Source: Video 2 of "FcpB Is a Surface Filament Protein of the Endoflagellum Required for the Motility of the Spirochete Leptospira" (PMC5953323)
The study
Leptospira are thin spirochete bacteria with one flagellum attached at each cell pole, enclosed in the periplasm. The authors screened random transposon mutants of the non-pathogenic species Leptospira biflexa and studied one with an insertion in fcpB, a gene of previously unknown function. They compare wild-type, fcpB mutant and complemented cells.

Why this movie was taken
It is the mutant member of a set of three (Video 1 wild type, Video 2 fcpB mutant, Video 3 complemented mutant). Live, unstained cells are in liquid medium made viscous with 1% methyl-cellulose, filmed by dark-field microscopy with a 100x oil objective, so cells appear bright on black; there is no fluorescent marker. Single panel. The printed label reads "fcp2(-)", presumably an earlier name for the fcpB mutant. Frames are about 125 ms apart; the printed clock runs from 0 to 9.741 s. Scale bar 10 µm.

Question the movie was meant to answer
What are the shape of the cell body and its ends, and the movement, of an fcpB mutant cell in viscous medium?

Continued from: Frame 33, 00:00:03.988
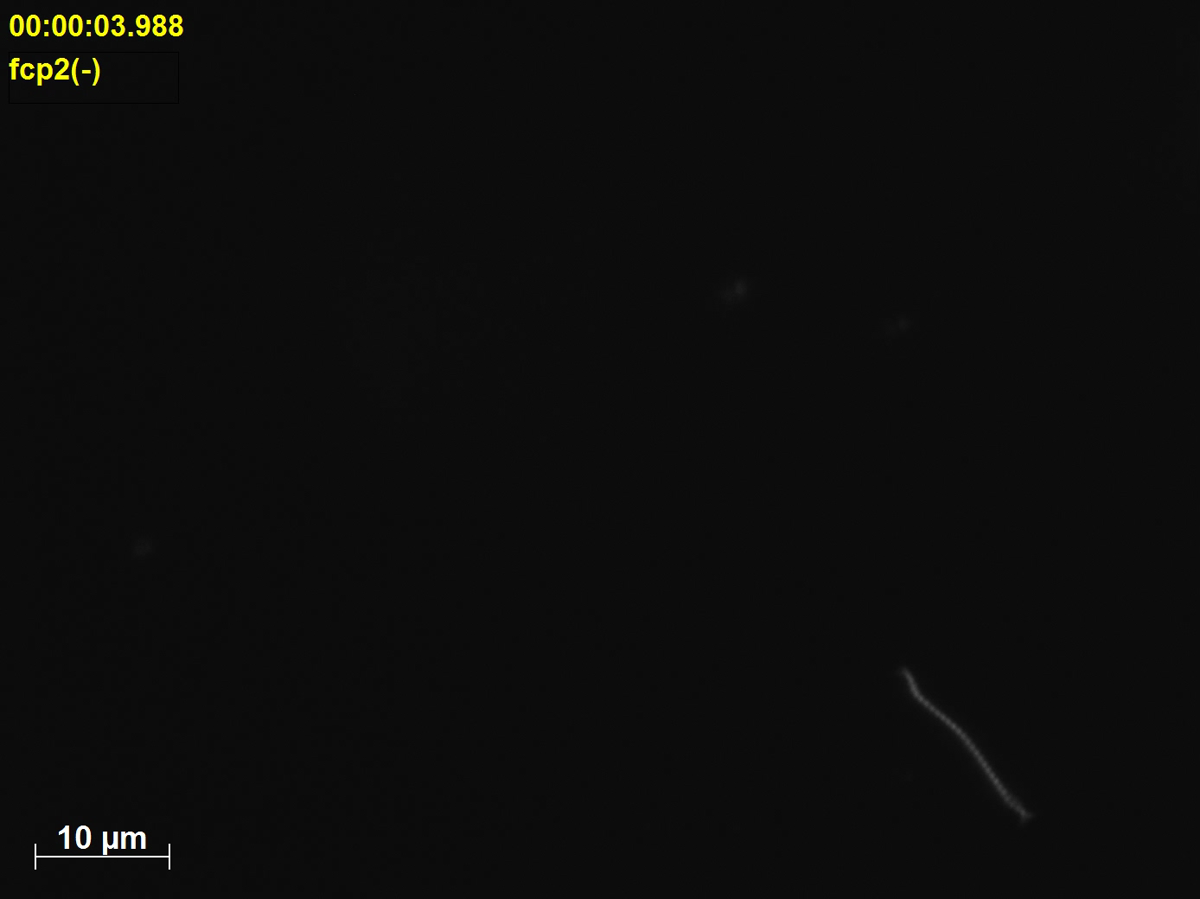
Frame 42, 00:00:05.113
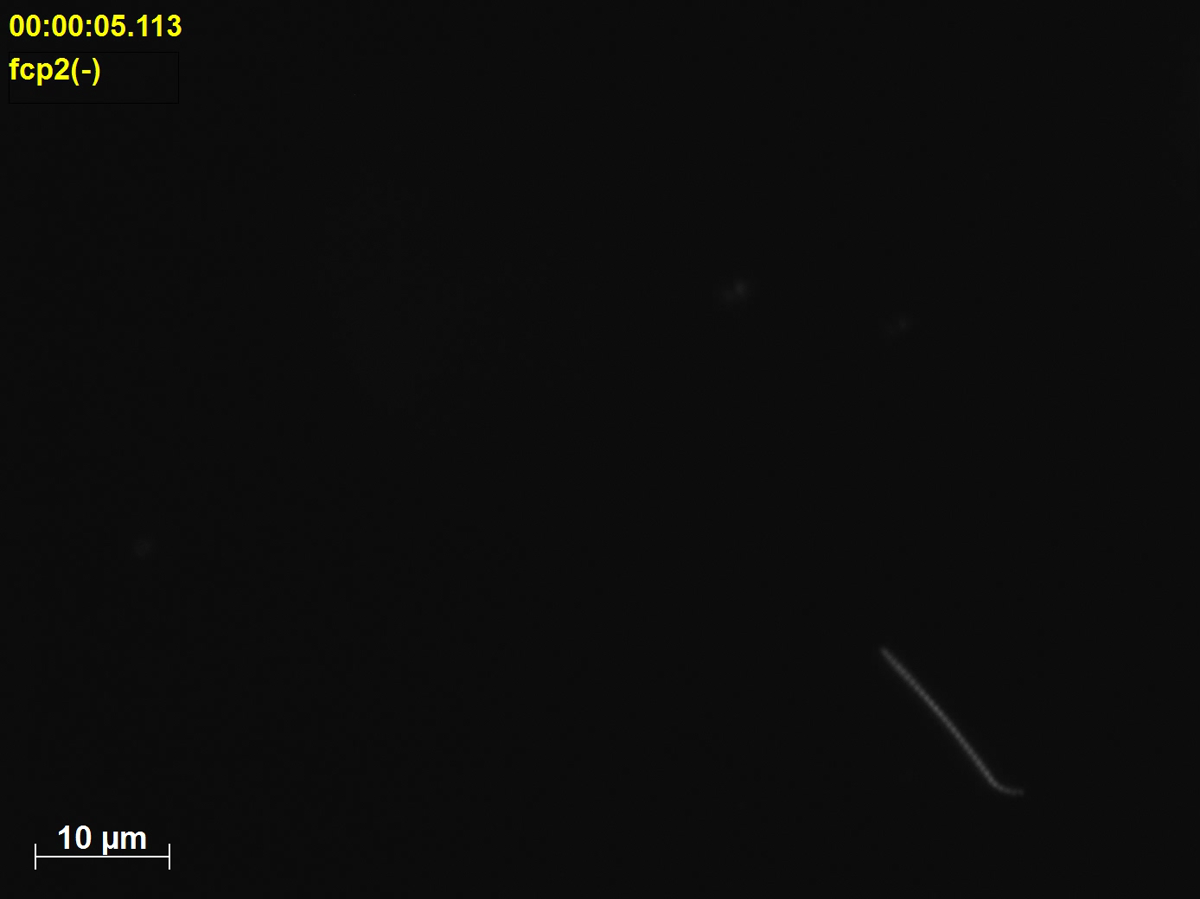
The mutant cell breaks out of its stall and swims in the direction opposite to its first long run, with the former trailing end now leading, and its end shapes change with the switch. Until 4.74 s it stays nearly in place, bowing and flexing, with a short hook at the end that is about to lead and a hook at the other end that changes side. By 4.86 s the leading hook is gone and the cell is moving; both ends have moved about 2.5 µm toward that straight end by 5.11 s, at 6–7 µm/s, close to the first run's speed. The trailing end carries a clear hook about 2 µm long.

In wild-type *Leptospira*, cells travel when the two motors turn in opposite senses as seen from outside and stall when they turn in the same sense (PMC7065911), so a reversal of one polar motor would turn a stalled cell into a swimming one. A similar switch probably happened here, except that the leading end became straight where a gyrating spiral would be expected. Release from a temporary tether could also end the stall, but would explain the matching shape change less directly. Because either pole can lead while straight, thrust probably comes from the rolling body helix, without a leading spiral.

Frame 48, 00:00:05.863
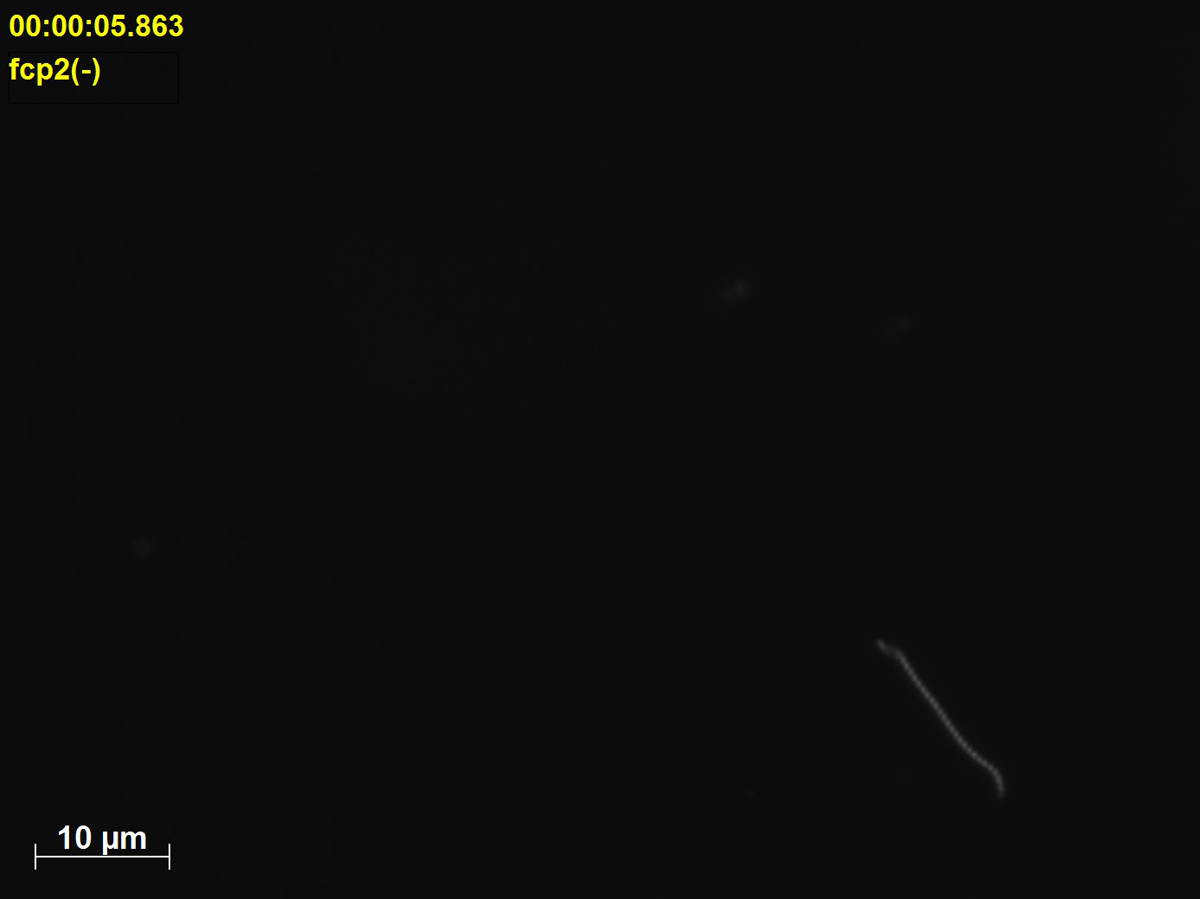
The mutant cell drops out of this reverse run and stalls again, and its leading end changes shape as it does so. That end is still straight at 5.24 s, after a last step of about 0.7 µm. By 5.36 s it has formed a short hook, and thereafter the cell stays within about half a micrometre, so this run lasted only about half a second.

Straightening has gone with starting, and hooking with stopping. This strengthens the idea of a polar motor reversal and makes a chance tether less likely, though the rotation sense remains unseen.

During the stall both hooks change side, and at 5.49–5.61 s the body bends into a shallow S rather than a single bow. Opposing torques from the two poles probably load the flexible cell cylinder, although rolling of a curved body contributes. The fine helix persists through these bends, and the leading end still forms only a hook of about 1–2 µm, never a wide spiral.

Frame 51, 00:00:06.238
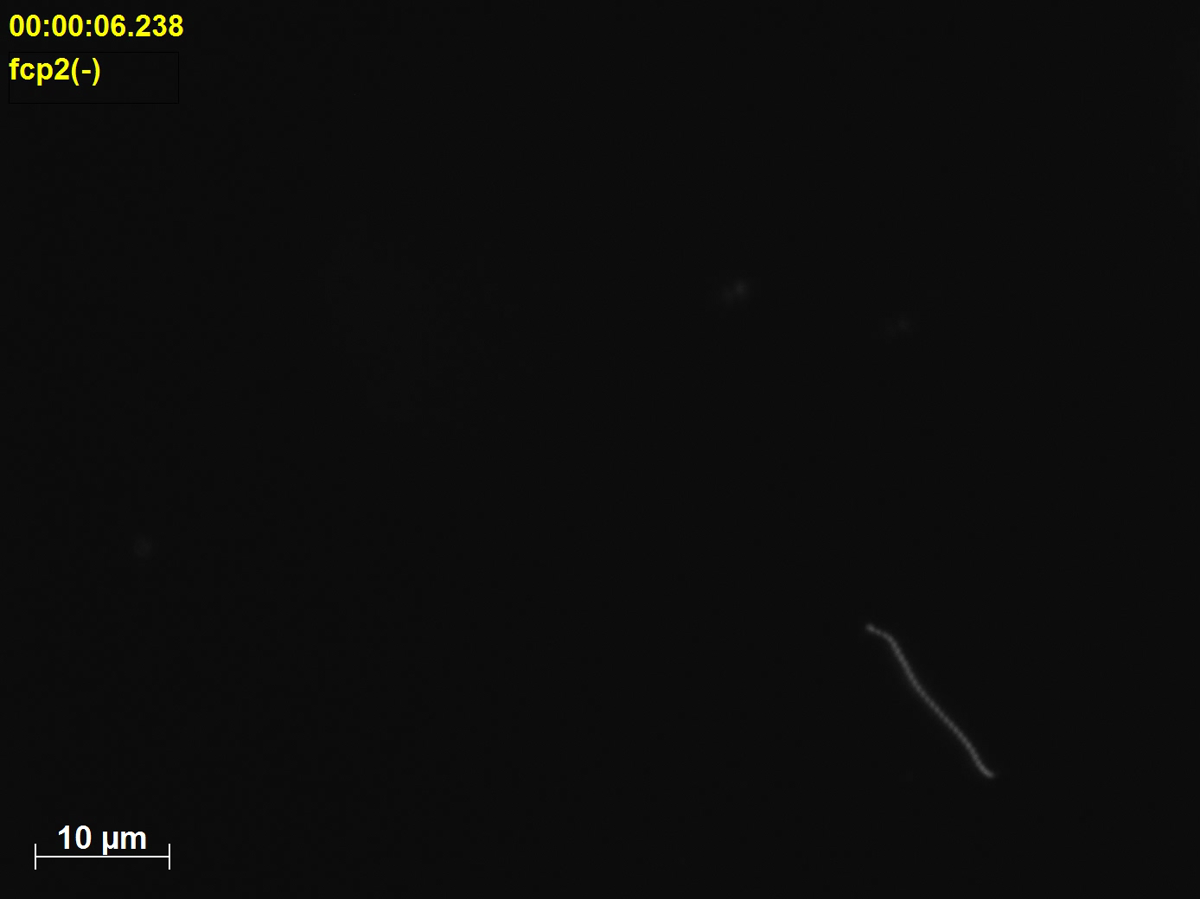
The mutant cell makes another very short advance toward the same pole, again while its leading end is straight. At 5.99 and 6.11 s that end's hook is gone and the trailing end keeps only a shallow, blurred bend. The cell's midpoint moves about 0.5 µm and then 0.7 µm toward the straight end, close to the earlier 6 µm/s. By 6.24 s a hook nearly 2 µm long is back at the leading end, and the step falls to 0.3–0.4 µm.

Hook loss going with travel and hook return with slowing fits a polar motor reversing briefly, then switching back. A fixed hook seen edge-on could also look straight, but would not by itself explain the advance.

As the cell slows, the body again takes a shallow S, with its hooks on opposite sides, as if the two poles were again loading the cylinder against each other. One frame cannot show whether it has fully stalled. There is still no wide leading spiral, and the fine helix is unchanged.

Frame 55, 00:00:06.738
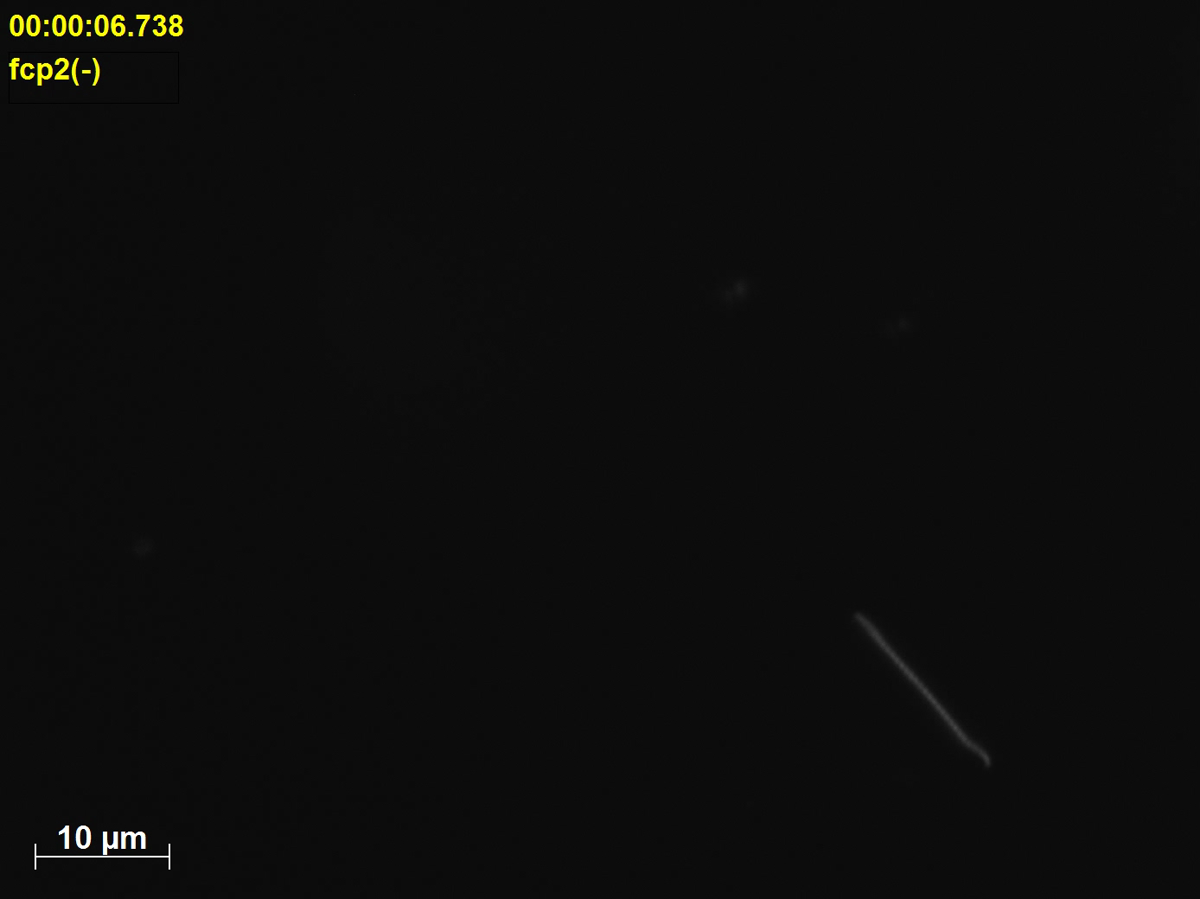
The mutant cell completes its stall and then starts another advance toward the same pole, again as one end changes from hooked to straight. From 6.24 to 6.49 s its midpoint shifts by less than 0.2 µm, so the slowing seen earlier did become a halt, though a brief one. Both ends are hooked throughout, and at 6.49 s one hook takes a tight double bend. By 6.61 s that end is straight and leads. The midpoint then moves about 0.4 µm, followed by 0.7 µm, approaching the usual 6 µm/s.

The double bend just before restart may be the pole deforming as its motor reverses, but a hook rolling into a new view could look similar. Body bowing disappears with the hook, which could mean relief of opposing torques or simply a bow seen edge-on. The trailing end keeps a small kink, blurred at 6.61 s, probably because it is turning.

The leading end also looks slightly broad and dim at 6.61 s, so a narrow, fast gyration cannot be excluded; a wide spiral is still absent.

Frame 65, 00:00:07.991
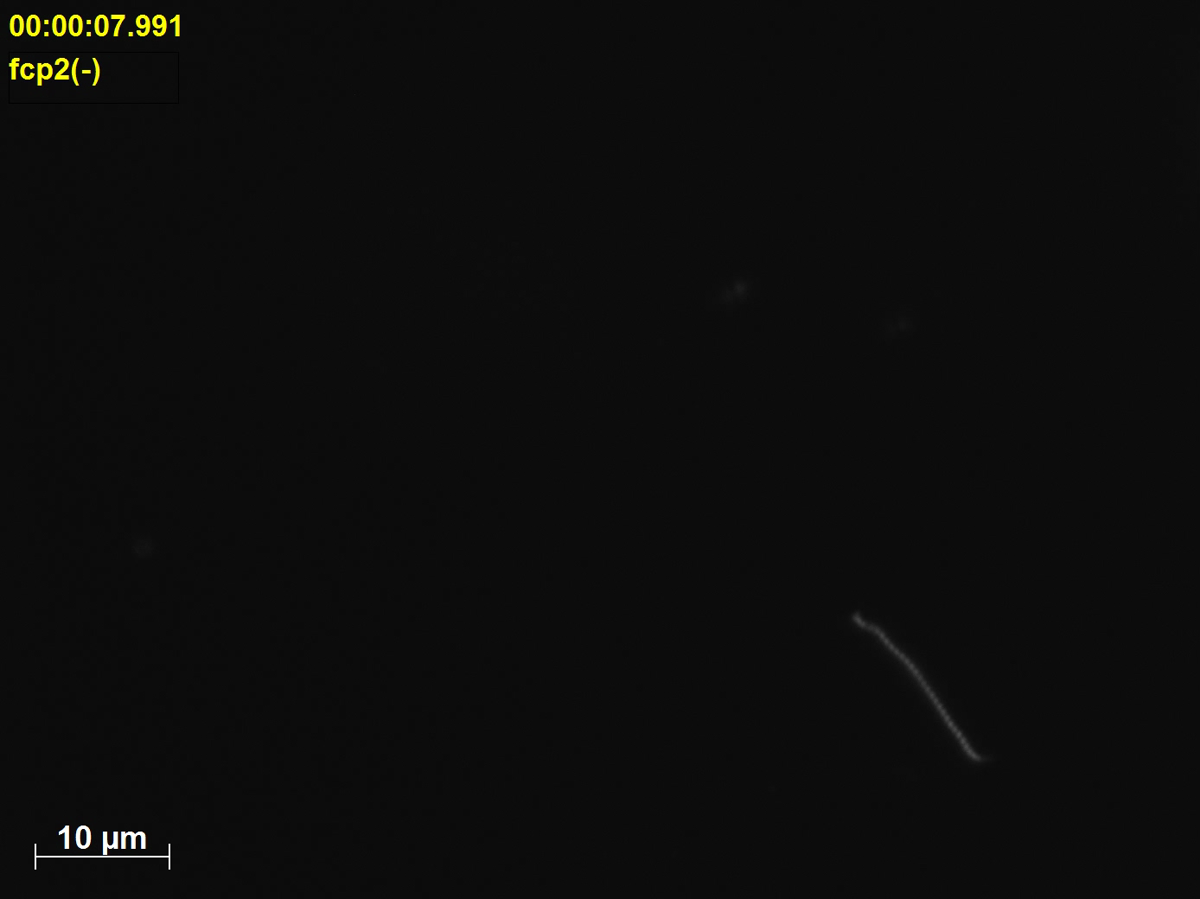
The mutant cell ends this run and stalls again, once more as its leading end goes from straight to hooked. Its midpoint moves about another 1 µm along the same heading by 6.99 s. The leading tip is already blurred and turned aside then, and is clearly hooked by 7.11 s. This repeat supports the idea that a polar motor switches between a travelling and a stalled state, though its rotation sense remains unseen.

The stall is not a complete standstill: from 7.11 to 7.99 s the cell slips back irregularly by about 0.5 µm, roughly a tenth of its run speed. Slightly unequal opposing torques could do this, and so could recoil of the methyl-cellulose.

The poles stay active while stalled. The hooks lie on opposite sides at 7.11–7.36 s, on the same side at 7.61 s, and opposite again at 7.99 s with both sides exchanged. Hooks rolling at different angles, active bending, or both could do this. At 7.74 s the body is almost straight without advancing, so a straight body alone does not mean that opposing torques have been relieved. The fine helix persists, and there is still no wide spiral.

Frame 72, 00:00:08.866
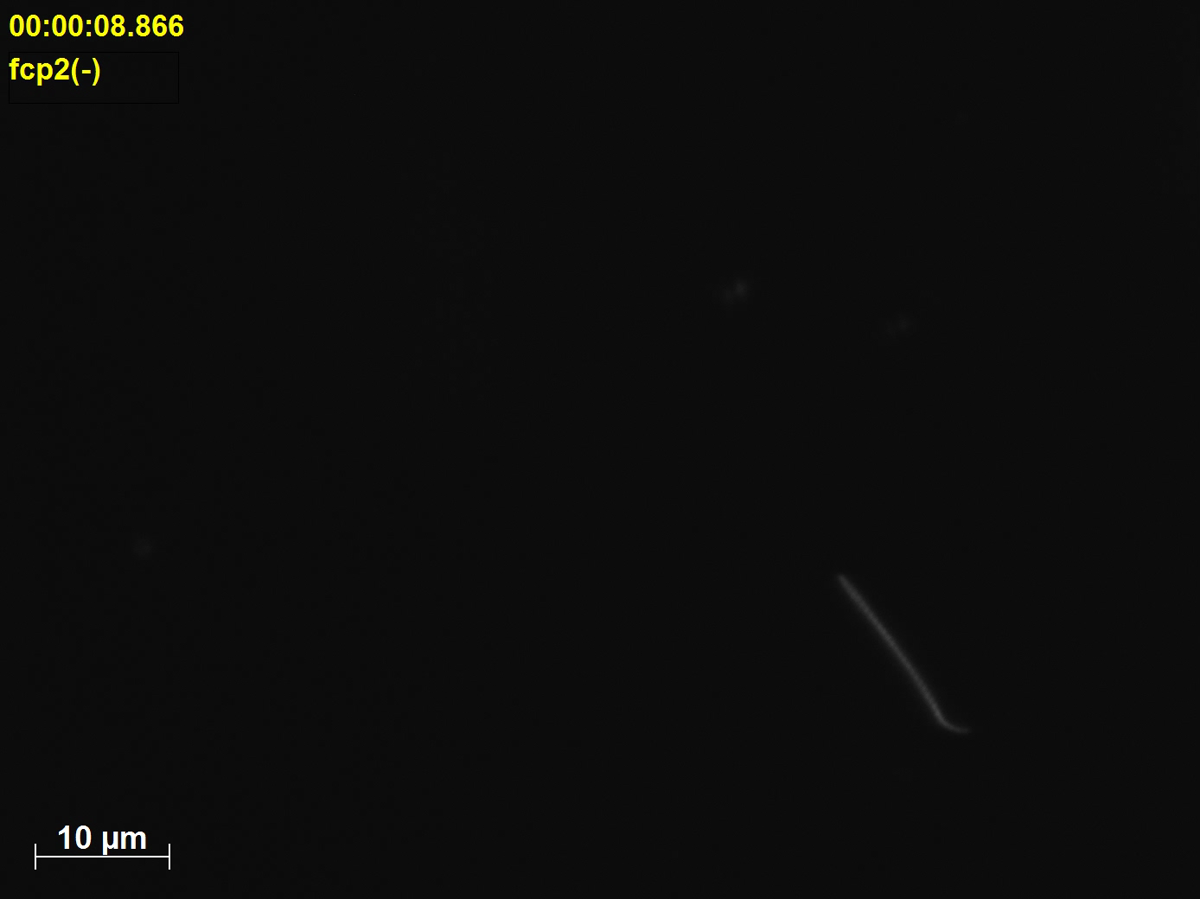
The mutant cell stays stalled until about 8.24 s, slipping back a little further, then starts another run toward the same pole, again as one end goes from hooked to straight and takes the lead. During the stall both hooks change side and the body's shallow S reverses between 8.12 and 8.24 s, as rolling or opposing polar torques would produce. By 8.37 s the leading end is straight and the cell begins to move; it covers about 3 µm by 8.87 s, reaching about 6 µm/s, so speed is similar from run to run.

The trailing hook, about 2 µm long, changes side at 8.62 s and back by 8.74 s while the leading end stays straight, probably because it is carried around as the cell rolls. End shape thus probably still depends on motor direction, but the wide leading spiral is missing.

The leading end's tight double bend recurs at 8.12 s, yet a simple hook follows before restart, so it is probably not a specific sign of reversal. The fine helix is less distinct during this run, but the body was already broader and dimmer at 8.12–8.24 s, before it moved, so focus probably contributes more than fast rolling.

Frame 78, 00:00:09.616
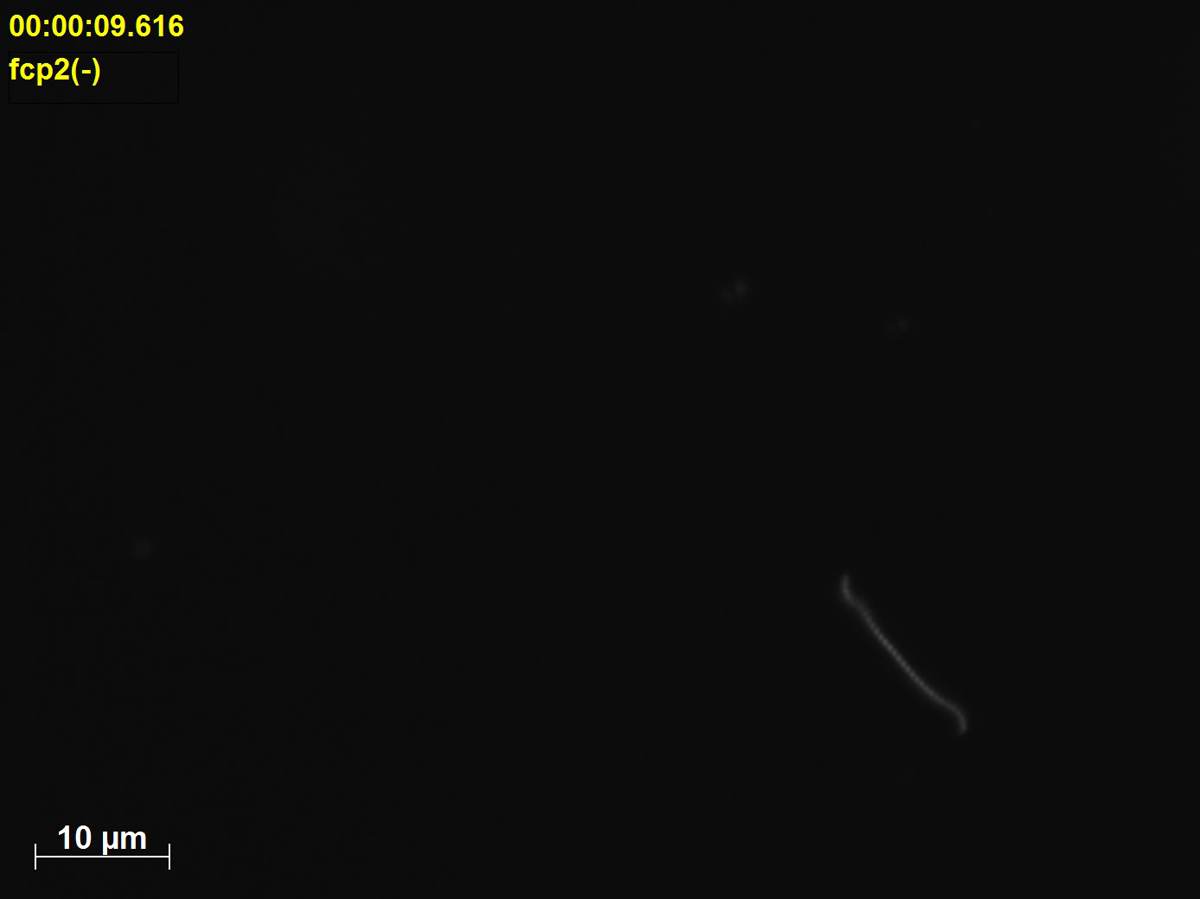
The mutant cell ends this run and stalls, again as its leading end goes from straight to hooked. It makes a last step of about 0.6 µm by 8.99 s, so the run lasted about 0.6–0.7 s and covered more than 3 µm. By 9.12 s the leading tip is blurred and turned aside, and the cell then stays within about half a micrometre. The repeated link between end shape and travel still fits a polar motor switching direction, although rotation itself is unseen.

While stalled, the leading hook turns to the opposite side by 9.62 s, and the trailing end alternates between hooked and nearly straight. The body's bow also reverses, as rolling or opposing polar torques would produce. The fine helix is distinct again, in a cell that is still stalled, which also fits a change of focus.

Across the movie, this mutant cell makes short runs at about 6–7 µm/s with small terminal hooks and no resolved wide spiral. FcpB may therefore help the flagellum bend the leading end, but that needs the wild-type and complemented movies.

